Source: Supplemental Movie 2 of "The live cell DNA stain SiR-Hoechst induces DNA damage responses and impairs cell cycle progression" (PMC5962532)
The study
The authors treat cultured human cells with the far-red DNA dye SiR-Hoechst (SiR-DNA) at several concentrations or with DMSO, film them, and ask whether the dye affects the cell cycle.

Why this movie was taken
It is the 1 µM SiR-Hoechst example for hTert-RPE1 cells (immortalised, non-transformed); other movies show DMSO and lower doses. Cells were asynchronous and loaded with dye 2 h before imaging, which continued in the dye. They express Cyclin B1-EYFP from its endogenous locus (apparently green), a cell cycle protein whose level and location can change over time; SiR-Hoechst marks DNA (apparently red). Colours are inferred from the frames. One panel; confocal, 20x air objective, five sections 5 µm apart; whether this is a projection is not stated. Frames are about 8 min apart; experiments ran 18–19 h, but this file has 68 frames (about 9 h), so it is probably an excerpt. No clock is printed. Scale bar 50 µm.

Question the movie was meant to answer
In cells exposed to 1 µM SiR-Hoechst, where is Cyclin B1 over time, how does its level change, and do the cells divide?

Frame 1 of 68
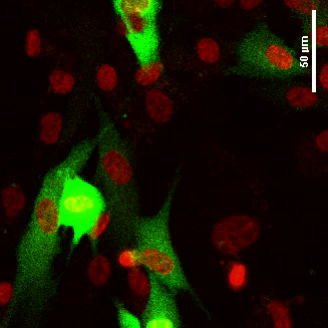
These cells run a cycle that Cyclin B1 makes visible. From other work, Cyclin B1 builds up through S and G2, binds CDK1 and stays mostly cytoplasmic because it is continually exported from the nucleus. It floods into the nucleus at mitotic entry, and APC/C-driven destruction from metaphase onward lets the cell exit mitosis. SiR-Hoechst binds the DNA minor groove, so the experiment asks whether 1 µM disturbs this sequence. If the dye damages DNA, a p53-p21 response could hold non-transformed cells in G2, with Cyclin B1 entering the nucleus and then being lost without division.

After about 2 h in dye, the population is still mixed. Most nuclei sit in cells with little Cyclin B1-EYFP, consistent with G1 or early S. Several spread cells have moderate, mainly cytoplasmic Cyclin B1, probably S to G2. One compact cell and an elongated one at the top edge have very high levels, suggesting late G2; the compact cell's patchy DNA might be early condensation, but its near-saturated signal makes nuclear Cyclin B1 hard to judge. A cell cut off at the lower edge seems to hold more Cyclin B1 in its nucleus than its cytoplasm, either nearing mitosis or leaving the cycle. No metaphase or anaphase is evident. Two small, intensely stained DNA bodies are probably pyknotic, dying cells.

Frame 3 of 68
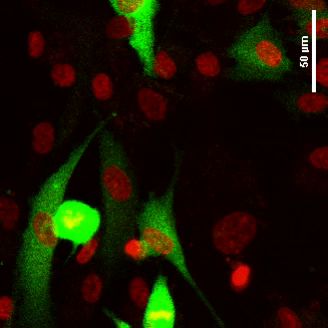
Two cells with high Cyclin B1 have gone into mitosis within about 16 min, so 1 µM dye has not stopped these late-G2 cells at the G2/M boundary. The cell at the lower edge went from Cyclin B1 concentrated in its nucleus to a bright, apparently uniform signal through the cell, with its DNA drawn into a bar resembling a metaphase plate. This settles the earlier doubt: its nuclear Cyclin B1 marked mitotic entry, not cycle exit. The envelope probably broke down, releasing nuclear Cyclin B1; cell rounding would further concentrate the signal, without needing much new synthesis.

The compact cell retracts its edges and rounds up, while its DNA clumps and loses its oval outline, fitting prophase to prometaphase. Its Cyclin B1 stays near saturation, so no destruction is evident and neither cell has separated its chromatids. The moderate-level neighbours keep intact nuclei and mainly cytoplasmic Cyclin B1. Both mitotic cells were probably already in G2 when dye was added, so they do not test longer exposure.

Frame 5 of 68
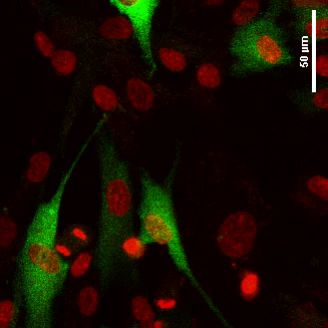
Both mitotic cells have passed the spindle checkpoint and divided their chromosomes, with APC/C-Cdc20 probably degrading Cyclin B1 and securin together. The lower-edge cell goes first: within one 8-min interval its near-saturated Cyclin B1 drops almost to background and its plate becomes two parallel DNA masses, still condensed now. The rounded cell aligns its clumped chromosomes into a plate, then does the same one frame later, its compact sister sets about 15 µm apart in late anaphase or early telophase. No bridge or lagging chromosome is evident, though small errors could be missed at this resolution.

Neighbours keep their Cyclin B1, so the loss is specific to the dividing cells and not bleaching. Falling CDK1 activity should now permit decondensation and cytokinesis, neither yet clear. At 1 µM, then, cells caught late in G2 can complete anaphase. The harder test is the left-hand and spindle-shaped cells, which retain intact nuclei; some signal overlaps their DNA, but cytoplasm above or below could explain it.

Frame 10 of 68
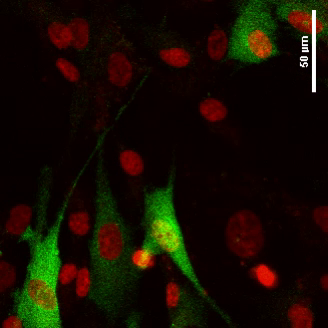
Mitotic exit is now complete at the chromosome level: with Cyclin B1 gone and CDK1 activity presumably low, the rounded cell's daughters rebuild interphase nuclei. Their chromatin stays in compact bars for one more frame, loosens into lobed masses by about 16 min, then smooths and swells. The nuclei move to about 30 µm apart with no visible DNA bridge, suggesting two separate daughters, although abscission cannot be seen. The visible lower-edge daughter also decondenses; faint Cyclin B1 beside it probably belongs to a neighbour.

The spindle-shaped cell now gives the more informative signal. Its Cyclin B1 builds up over the nucleus across about 40 min, from partial overlap to at least cytoplasmic intensity, making true nuclear accumulation likelier than overlying cytoplasm. Yet its nucleus remains oval and the cell stays spread, unlike a cell entering mitosis. It could be in late G2, or in p53-p21-dependent nuclear retention; division or loss of Cyclin B1 without it would distinguish these. The left-hand cell still largely excludes Cyclin B1 from its nucleus. The brightest top-edge cell leaves the field, its fate unknown.

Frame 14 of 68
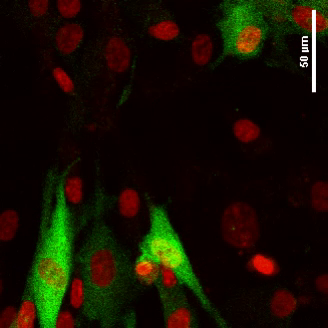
The spindle-shaped cell keeps Cyclin B1 in its nucleus without starting mitosis, which shifts the balance toward a G2 delay. In unperturbed cells, a large nuclear influx normally comes only minutes before envelope breakdown. Here the nuclear signal has held at or above the cytoplasmic level for about another 32 min, while the nucleus stays oval and the DNA uncondensed. Small patches poor in Cyclin B1 within it, perhaps nucleoli, favour protein inside the nucleus over overlying cytoplasm. Retention of inactive Cyclin B1–CDK1 by p21 after DNA damage would fit, but the movie shows neither p21 nor damage. Slow mitotic entry remains possible, since total Cyclin B1 has not clearly fallen.

The left-hand cell still holds most Cyclin B1 in its cytoplasm, presumably through continued export. As its long process withdraws, leaving a fragment behind, its body narrows; its brighter signal may therefore reflect thickening as well as synthesis. This looks like motility, not mitotic rounding. No new division is visible.

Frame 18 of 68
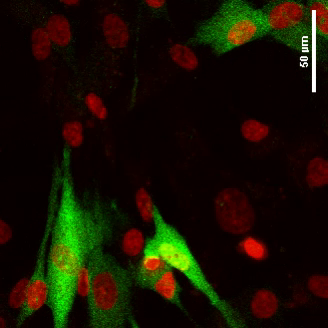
The spindle-shaped cell keeps moving Cyclin B1 into its nucleus and still does not enter mitosis. The nuclear signal now clearly exceeds the cytoplasmic signal and outlines dark, probably nucleolar, patches, so this is real nuclear protein. After more than an hour of nuclear enrichment, the nucleus is still oval, the DNA is uncondensed and the cell stays spread. The lower-edge cell went from nuclear Cyclin B1 to a plate within about 16 min, so this cell is delayed by comparison. Import now probably outpaces export, or the protein is trapped there, while CDK1 activity stays too low for condensation. Cyclin B1 has not yet been destroyed, so cycle exit remains unproven.

The spreading upper-right cell keeps mainly cytoplasmic Cyclin B1, so nuclear retention is not general. The left-hand cell also has less in its nucleus than its cytoplasm, but the gap has narrowed slowly since the start, from under half to more than four-fifths of the cytoplasmic level; a thicker, narrower body laying cytoplasm over the nucleus could account for part of that. A low-Cyclin B1 cell, probably in G1, slides past the spindle-shaped cell, its nucleus moving roughly 45 µm in 32 min and narrowing on the way; motility clearly continues in dye. No new division is visible.

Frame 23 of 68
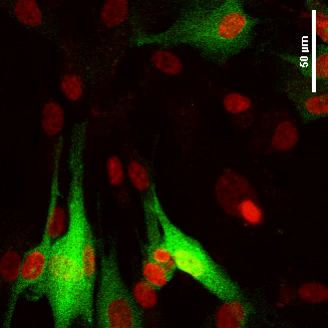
The left-hand cell is now letting Cyclin B1 into its nucleus, making it a second candidate for G2 retention. Over these 40 min its nuclear signal rises from slightly below the cytoplasm to about equal with it, continuing a slow climb under way since the start, while the nucleus stays oval, the DNA uncondensed and the cell spread. A neighbour's narrow nucleus picks up apparent Cyclin B1 as it overlaps this cell, so out-of-focus cytoplasm could contribute. Still, the gradual rise resembles how the spindle-shaped cell began. A slow approach to mitosis is equally possible this early.

The spindle-shaped cell still holds more Cyclin B1 in its nucleus than its cytoplasm, about 100 min after the two first matched, and its lower part broadens rather than rounding. Such persistence strengthens the case for a G2 delay, with CDK1 probably held inactive, but Cyclin B1 destruction has not clearly begun. The upper-right cell keeps Cyclin B1 out of its nucleus; its dimmer cytoplasm could reflect thinning as it spreads. No cell visibly enters mitosis.

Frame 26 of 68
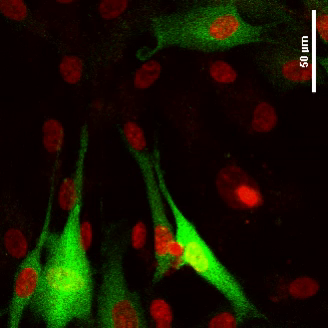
The spindle-shaped cell remains held before mitosis, with Cyclin B1 in its nucleus for about two hours since nucleus and cytoplasm first matched. Its nucleus is still oval, with small Cyclin B1-poor patches and uncondensed DNA, so CDK1 probably stays below the level needed for mitotic entry. The cytoplasm brightens as the cell narrows, making its nuclear excess less obvious; this fits thickening as well as synthesis and gives no sign of Cyclin B1 destruction.

The left-hand cell also keeps Cyclin B1 signal over its nucleus, near the cytoplasmic level, without condensing its DNA. The neighbour's narrow nucleus loses most of its apparent Cyclin B1 as it slides clear, confirming that overlap can mimic nuclear protein, so retention here is likely but less certain.

Beside the spindle-shaped cell, a moderate-Cyclin B1 cell elongates and its nucleus moves roughly 20 µm while still largely excluding the protein. The upper-right cell also excludes it and withdraws its trailing tail. No cell divides.

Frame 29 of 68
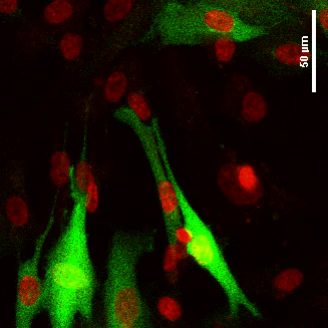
The left-hand cell now more convincingly holds Cyclin B1 in its nucleus, joining the spindle-shaped cell in a probable G2 delay. Its nuclear signal rises further over these 24 min to roughly the cytoplasmic level, with no neighbouring nucleus overlapping it. Yet its nucleus stays oval and its DNA uncondensed about 50 min after the two levels first came close. Its upper process retracts, leaving a thin strand, but the body stays spread. Thickening may add to the brightness, and slow mitotic entry is still possible.

The spindle-shaped cell has now kept Cyclin B1 in its nucleus for about 2.5 h without condensing its DNA or rounding. Cyclin B1 is still abundant, so this is retention rather than destruction, and CDK1 activity is presumably still held low.

The adjacent elongated cell moves its nucleus about another 25 µm and the upper-right cell stays spread, both with Cyclin B1 largely cytoplasmic. Nuclear retention therefore remains confined to the cells with most Cyclin B1, probably those furthest into G2. No cell divides.

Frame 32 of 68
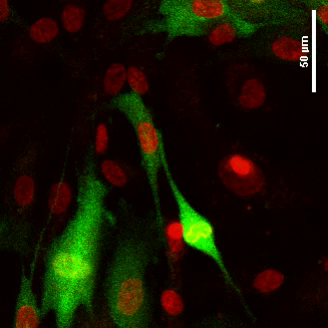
The spindle-shaped cell may at last be entering mitosis, so my G2-delay reading now looks more like a late entry than a lasting arrest. Nearly three hours after Cyclin B1 in its nucleus first matched the cytoplasm, its body compacts and its lower end shrinks to a thin strand. Over the last frame or two its smooth oval nucleus becomes indented, with coarser DNA texture and a sharper rim. This fits rising CDK1 activity and early prophase condensation, but contraction of the cell could also fold an interphase nucleus. Cyclin B1 stays abundant, and neither envelope breakdown nor a plate is evident.

The left-hand cell instead spreads its upper end, while its nucleus stays oval and now stands above the cytoplasmic level. It dims in the last 8 min, but its neighbour dims at the same moment, so this is no sign of Cyclin B1 loss. That neighbour, a spread cell with only moderate Cyclin B1 that has sat between these two since the start, is becoming a third case: its nucleus, at half the cytoplasmic level or less until about 40 min ago, now roughly matches it without any DNA condensation. The adjacent elongated cell moves its nucleus nearly 40 µm and draws in its rear, still excluding most Cyclin B1.

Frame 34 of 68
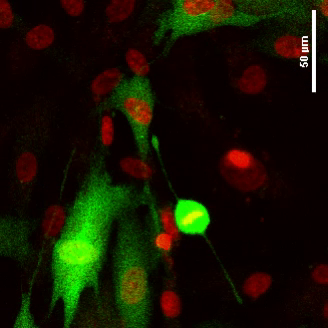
The spindle-shaped cell has committed to mitosis: within 8 min its indented nucleus gives way to a ragged chromosome bar, and by 16 min the chromosomes form a tight plate in a rounded cell. This corrects my G2-arrest reading; about three hours of nuclear Cyclin B1 was a delay that ended in mitotic entry. CDK1 was probably restrained until activation became self-reinforcing, allowing condensation and envelope breakdown, while spindle microtubules, not labelled here, gathered the chromosomes. Rounding leaves two thin processes, still attached to the cell body, and concentrates the already abundant Cyclin B1 to near saturation. None has visibly been destroyed, so anaphase remains to be tested.

The left-hand cell holds Cyclin B1 clearly above its cytoplasmic level in an oval, uncondensed nucleus, while its upper end extends a side protrusion. By the spindle-shaped cell's example, its nuclear retention could still precede mitosis. The moderate-level cell beside it has Cyclin B1 in its nucleus at or just above the cytoplasmic level, also without condensing.

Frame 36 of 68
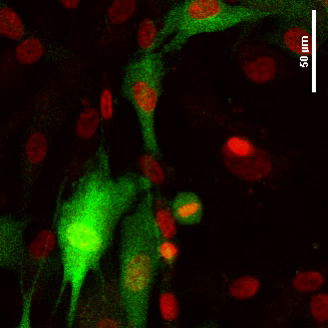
The spindle-shaped cell has switched on Cyclin B1 destruction at metaphase, so despite its long G2 delay it apparently satisfies the spindle checkpoint. It holds a tight plate at near-saturated Cyclin B1 for one more frame, then loses most of the signal within 8 min. Its chromosomes still form a single, slightly thicker bar, so the loss is ahead of any visible chromatid separation. That order fits APC/C-Cdc20 degrading Cyclin B1, and probably securin, to trigger anaphase, though saturation could hide an earlier start. Only about 24 min separate the ragged chromosome bar from this drop, so the delay lay before mitosis, not within it. The cell's thin processes fade before the body dims, so retraction or thinning probably came first.

The left-hand cell keeps abundant Cyclin B1 in its nucleus, so the loss is again specific to the mitotic cell. Its body shortens and narrows slightly, but its nucleus stays oval and uncondensed, giving no firm sign of mitotic entry.

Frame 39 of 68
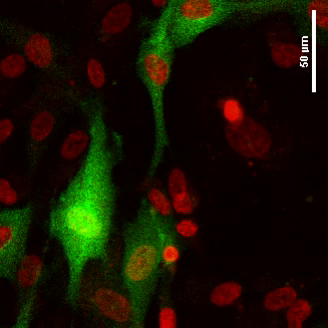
The formerly spindle-shaped cell completes chromosome segregation and starts rebuilding interphase nuclei, so its roughly three-hour G2 delay did not prevent division in 1 µM dye. Within 8 min its plate splits into two compact, parallel chromosome sets about 14 µm apart, while the remaining Cyclin B1 falls nearly to background. Loss therefore begins before visible separation and is essentially complete by late anaphase. Over the next 16 min both sets broaden into lobed masses, consistent with falling CDK1 activity allowing decondensation and envelope reassembly. No bridge or lagging chromosome is evident; cytokinesis cannot be followed once the cytoplasmic signal is gone.

The left-hand cell withdraws its side protrusion and extends its upper end, yet keeps Cyclin B1 above the cytoplasmic level in an oval, uncondensed nucleus, about two hours after the two levels first came close. The moderate-level cell, now beside the new daughters, likewise keeps Cyclin B1 in its nucleus at or above its cytoplasmic level, about an hour after the two first matched, so it is a third candidate for delay. The upper cells still largely exclude it.

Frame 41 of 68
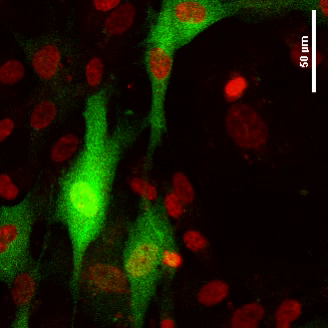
The left-hand cell keeps Cyclin B1 concentrated in its nucleus and still has not entered mitosis, about 2.4 h after the two levels first came close. The nucleus stands out strongly, but nucleus and cytoplasm brighten together over these 16 min and their contrast does not increase, so there is no sign of fresh net import; the nuclear signal is near saturation, which could hide a small gain. The nucleus stays smooth and oval with no clear chromosome condensation. CDK1 may be near its activation threshold, or the complex may still be held inactive. The cell narrows below but pushes out a broad, thin side protrusion above, so it is still crawling rather than rounding.

The moderate-level cell also keeps Cyclin B1 in its nucleus, where signal-poor, probably nucleolar patches support true nuclear protein.

The new daughters' lobed nuclei separate from roughly 16 to 25 µm and stain less intensely, fitting continued decondensation, with no visible DNA bridge. The two upper cells still largely exclude Cyclin B1 from their nuclei.

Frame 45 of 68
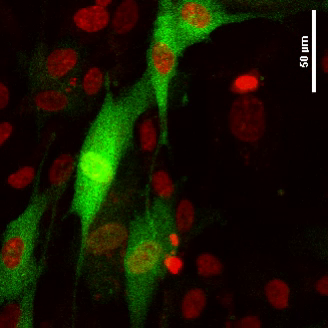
The left-hand cell still holds its Cyclin B1 in the nucleus without entering mitosis, nearly three hours after nuclear and cytoplasmic levels first came close. That is about as long as the spindle-shaped cell waited, yet this nucleus remains smooth and oval. The cell keeps crawling, carrying its nucleus roughly 20 µm upward as the side protrusion becomes its leading arm and the old upper process thins. CDK1 is therefore probably still restrained, with no visible Cyclin B1 destruction.

The moderate-level cell also retains nuclear Cyclin B1 in uncondensed chromatin. The large nucleus beside it shows a weak signal above its faint cytoplasm, perhaps another case of retention at low abundance. The upper and lower-left cells still mostly exclude it.

The spindle-shaped cell's daughters now have smoother, rounder nuclei about 55 µm apart, moving as independent cells. Next to the moderate-level cell, an intensely stained DNA body breaks into pieces, fitting late apoptosis, although one death cannot be attributed to the dye.

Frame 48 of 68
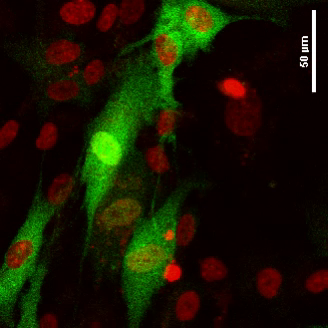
The left-hand cell concentrates its Cyclin B1 still more strongly in the nucleus, yet does not enter mitosis. About 3.3 h after the two levels first came close, it has outlasted the spindle-shaped cell's delay. Its nucleus remains smooth and oval and moves roughly 13 µm as the upper end broadens into a thin sheet. The nucleus stays near saturation while the cytoplasm dims, so part of the contrast probably comes from thinning and part from net import; some cytoplasmic loss cannot be excluded. CDK1 is presumably still restrained, but neither eventual division nor cycle exit is settled.

The large neighbouring nucleus shows its weak Cyclin B1 more clearly above a faint cytoplasm, strengthening the case for low-level nuclear retention. In the moderate-level cell, the narrowing cytoplasm brightens to match or exceed the nucleus, making its retention less distinct. The upper and lower-left cells still mostly exclude Cyclin B1 as they crawl and reshape. No cell divides.

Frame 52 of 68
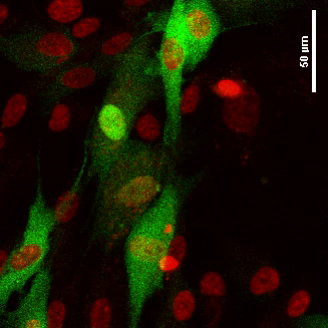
The left-hand cell is now losing Cyclin B1 without entering mitosis, first from its cytoplasm and then from its nucleus, moving the balance from a slow approach toward leaving the cycle from G2. Cytoplasmic signal falls by more than half over these 32 min; the nucleus holds for the first 8 min, then drops to about three-quarters of its peak while still standing out strongly. The cell draws in its tail without an obvious matching gain in spread area, so thinning alone explains the drop less well; neighbours stay bright, so bleaching does not. Import could contribute to emptying the cytoplasm, but the nucleus does not brighten as the cytoplasm fades, so shifting protein from one to the other is not enough. Unlike the abrupt mitotic losses, this decline is gradual, in a smooth oval nucleus about 3.9 h after the levels first came close. In other work, p53-p21 signalling sequesters Cyclin B1 in the nucleus before APC/C-Cdh1 destroys it (PMC5418196); continued nuclear loss would support that order here.

The moderate-level cell's nucleus and cytoplasm are about equally bright, so its retention is no longer distinct. The upper cells narrow and brighten but still mostly exclude Cyclin B1. No cell divides.

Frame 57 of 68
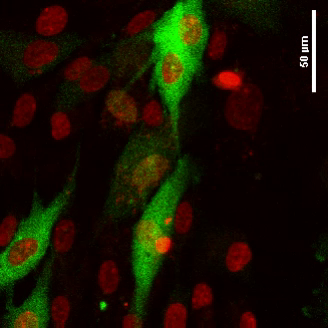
The left-hand cell destroys its nuclear Cyclin B1 without dividing, so it has apparently left the cycle from G2. The nuclear signal falls steadily from about three-quarters of its peak to a weak remnant over about 40 min, while the remaining cytoplasmic signal fades first, mostly within 16 min. Throughout, the cell keeps one oval, uncondensed nucleus, with no rounding or plate. That nucleus carries roughly one and a half times the SiR-Hoechst signal of either daughter of the spindle-shaped cell, which fits replicated DNA that was never divided, although dye signal is only a rough measure of DNA content. Neighbours stay bright, which argues against bleaching, and with the cytoplasm nearly empty, export alone cannot explain the loss.

Similar nuclear retention can therefore end in division, as in the spindle-shaped cell, or in exit. In other work, p21 produced after DNA damage holds Cyclin B1 in the nucleus before APC/C-Cdh1-dependent destruction and senescence (PMC5418196). That fits, though p21 and damage are not shown, and one cell cannot tie the exit to the dye.

The large neighbouring nucleus keeps weak Cyclin B1, a possible later stage or low-level retention. The upper and lower-left cells still mostly exclude it, and no cell divides.

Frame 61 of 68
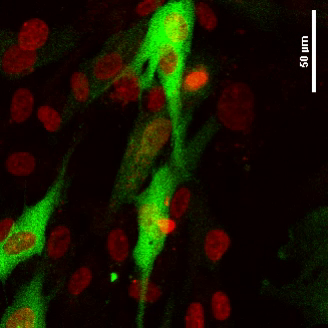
The former left-hand cell finishes destroying its Cyclin B1: the weak nuclear remnant fades within the first 8 to 16 min and does not return. One intact, uncondensed nucleus remains, so the exit from G2 without mitosis is now more firmly supported. Without Cyclin B1, this cell cannot readily re-enter the mitotic route, although the movie is too short to show that its withdrawal is permanent.

The upper cell nearest the top edge may be starting the same sequence. Its nuclear Cyclin B1 rises over the last 16 min while its DNA stays uncondensed; brighter cytoplasm above or below could contribute, so retention, mitotic entry and overlap remain open. Its companion's nuclear signal only fluctuates.

The moderate-level cell compacts and brightens, with Cyclin B1 over its nucleus near the cytoplasmic level, but shows no chromosome condensation. The large nucleus moves about 22 µm and loses much of its excess over the cytoplasm, which fits slow loss but also cytoplasmic thickening as the cell narrows. The lower-left cell still excludes most Cyclin B1. No cell divides.

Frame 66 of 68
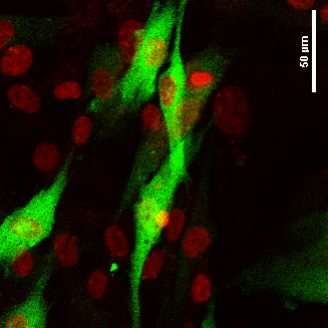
The lower-left cell is now letting Cyclin B1 into its nucleus after hours of mostly excluding it. Its nuclear signal climbs toward the cytoplasmic level, mainly over the last 16 min, while its DNA stays uncondensed and its body spread. Import may be starting to outpace export, as it seemed to early in the two cells that took opposite routes, so this could precede either division or G2 exit. A neighbour's nucleus crosses this cell, and overlying cytoplasm may also contribute.

The cell nearest the top edge does not follow through on its earlier rise: its nuclear signal dips around the middle of the interval, then only partly recovers. My suggestion that it was starting the retention sequence is therefore weakened. It separates from its companion, which stretches thin and still excludes most Cyclin B1.

The moderate-level cell keeps Cyclin B1 over its nucleus near the cytoplasmic level, without chromosome condensation. The large nucleus moves roughly 20 µm beneath a brighter process, making its weak residual signal hard to judge. No cell divides.

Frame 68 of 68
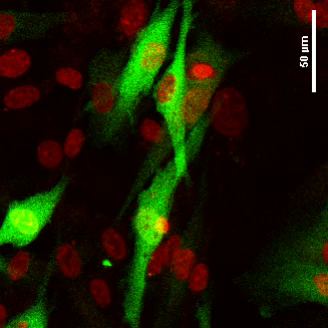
The lower-left cell suddenly imports Cyclin B1 into its nucleus: within 8 min the nuclear signal goes from about the cytoplasmic level to clearly above it, and stays there 8 min later. Overlying cytoplasm cannot explain such an excess. The cell also shortens and draws in its edges. This is much faster than the slow rises I compared it with earlier, so that comparison no longer fits. It looks more like mitotic entry: in the DMSO movie of the same study, three cells made a similar jump, rounded within about 8–24 min and lost their Cyclin B1 within about 32 min. Rising CDK1 activity in prophase would do this, and the patchy nuclear texture might be early condensation. Yet the nucleus remains oval and intact, and in other work p21-dependent nuclear translocation before G2 exit is also a sharp transition (PMC5418196), so its fate is unresolved as the movie ends.

The large nucleus emerges from beneath its neighbour's process still holding weak Cyclin B1, supporting low-level retention. The moderate-level cell keeps nuclear Cyclin B1 without condensing, and the upper cells still mostly exclude it.

Overall, three cells divided and one left G2 without mitosis; a single cell cannot show that 1 µM dye caused the exit.

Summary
RPE1 cells build up Cyclin B1 through S and G2, mostly in the cytoplasm. Mitosis normally follows CDK1 activation and nuclear import, and APC/C then destroys Cyclin B1. Two cells already near mitosis at the start followed this route: they entered by 16 min and separated their chromosomes by about 32 min, as Cyclin B1 fell within 8–16 min.

Two cells that entered the movie at moderate levels behaved differently. The spindle-shaped cell's nuclear Cyclin B1 matched its cytoplasm by 1.2 h and stayed high for about three hours, until it condensed its chromosomes at 4.3 h. It formed a plate at 4.4 h, began losing Cyclin B1 at 4.7 h and was rebuilding daughter nuclei by 5.1 h. The left-hand cell's nuclear Cyclin B1 climbed slowly from the start, matched its cytoplasm by about 2.9 h, then disappeared between about 6.5 and 7.7 h, leaving one uncondensed nucleus. A third, moderate-level cell reached nuclear levels matching its cytoplasm by about 4.1 h and kept substantial nuclear Cyclin B1 to the end without condensing. Other cells stayed in interphase; one imported Cyclin B1 abruptly around 8.8 h, fate unknown.

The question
Partly answered. Cyclin B1 is mainly cytoplasmic in most positive cells, but several hold it in the nucleus for hours without condensing DNA (frames 18, 34, 48). It disappears abruptly in division (frames 3–5, 34–39) or gradually without it (frames 49–59). Three cells segregate their chromosomes, so 1 µM dye does not block mitosis outright. Only one of these was not already at mitotic entry, and it was delayed. One cell apparently leaves the cycle from G2. In the companion DMSO movie, three cells timed from nuclear influx to Cyclin B1 loss took only about 24–32 min; in the 0.5 µM movie, one cell held nuclear Cyclin B1 for hours and lost it without dividing. That pattern fits a DNA damage response, but damage, p53 and p21 are not shown. Other work reports severe anaphase bridges and DNA damage when SiR-DNA-stained cells, RPE-1 included, are imaged with far-red light (PMC10509460); no bridge is evident here, at coarse resolution. Few cells, example movies and no shown dye-without-illumination control mean neither frequency nor cause is established.

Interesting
1. Similar nuclear retention ended in division in one cell and exit in another. Fate may depend on a competition between CDK1 activation and p21 accumulation. The two fates are clear; the mechanism is a guess. Film p21 and CDK1-activity reporters together, with and without p53.

2. In the exiting cell, cytoplasmic Cyclin B1 reached half its level roughly 25 min before nuclear Cyclin B1 did, and nuclear loss took about an hour against 8–16 min in mitosis. The nucleus did not brighten as the cytoplasm faded, so import alone may not empty the cytoplasm, although near-saturation could hide some gain. Destruction, perhaps by APC/C-Cdh1, may begin there or be balanced by import. I am fairly sure of the order and unsure of the cause, since thinning contributed. Deplete Cdh1, block nuclear import or inhibit the proteasome, and measure total fluorescence in complete, unsaturated z-stacks.

3. SiR-Hoechst itself hints at DNA content: each daughter of the spindle-shaped cell carried about half its mother's signal, while the exited nucleus kept roughly one and a half times a daughter's. The large nucleus that kept weak Cyclin B1 for hours gave an intermediate value, so it could be an arrested 4N cell or one retaining Cyclin B1 at low abundance. Confidence is low. Measure DNA content and p21 by staining after filming, and follow it longer for senescence markers.

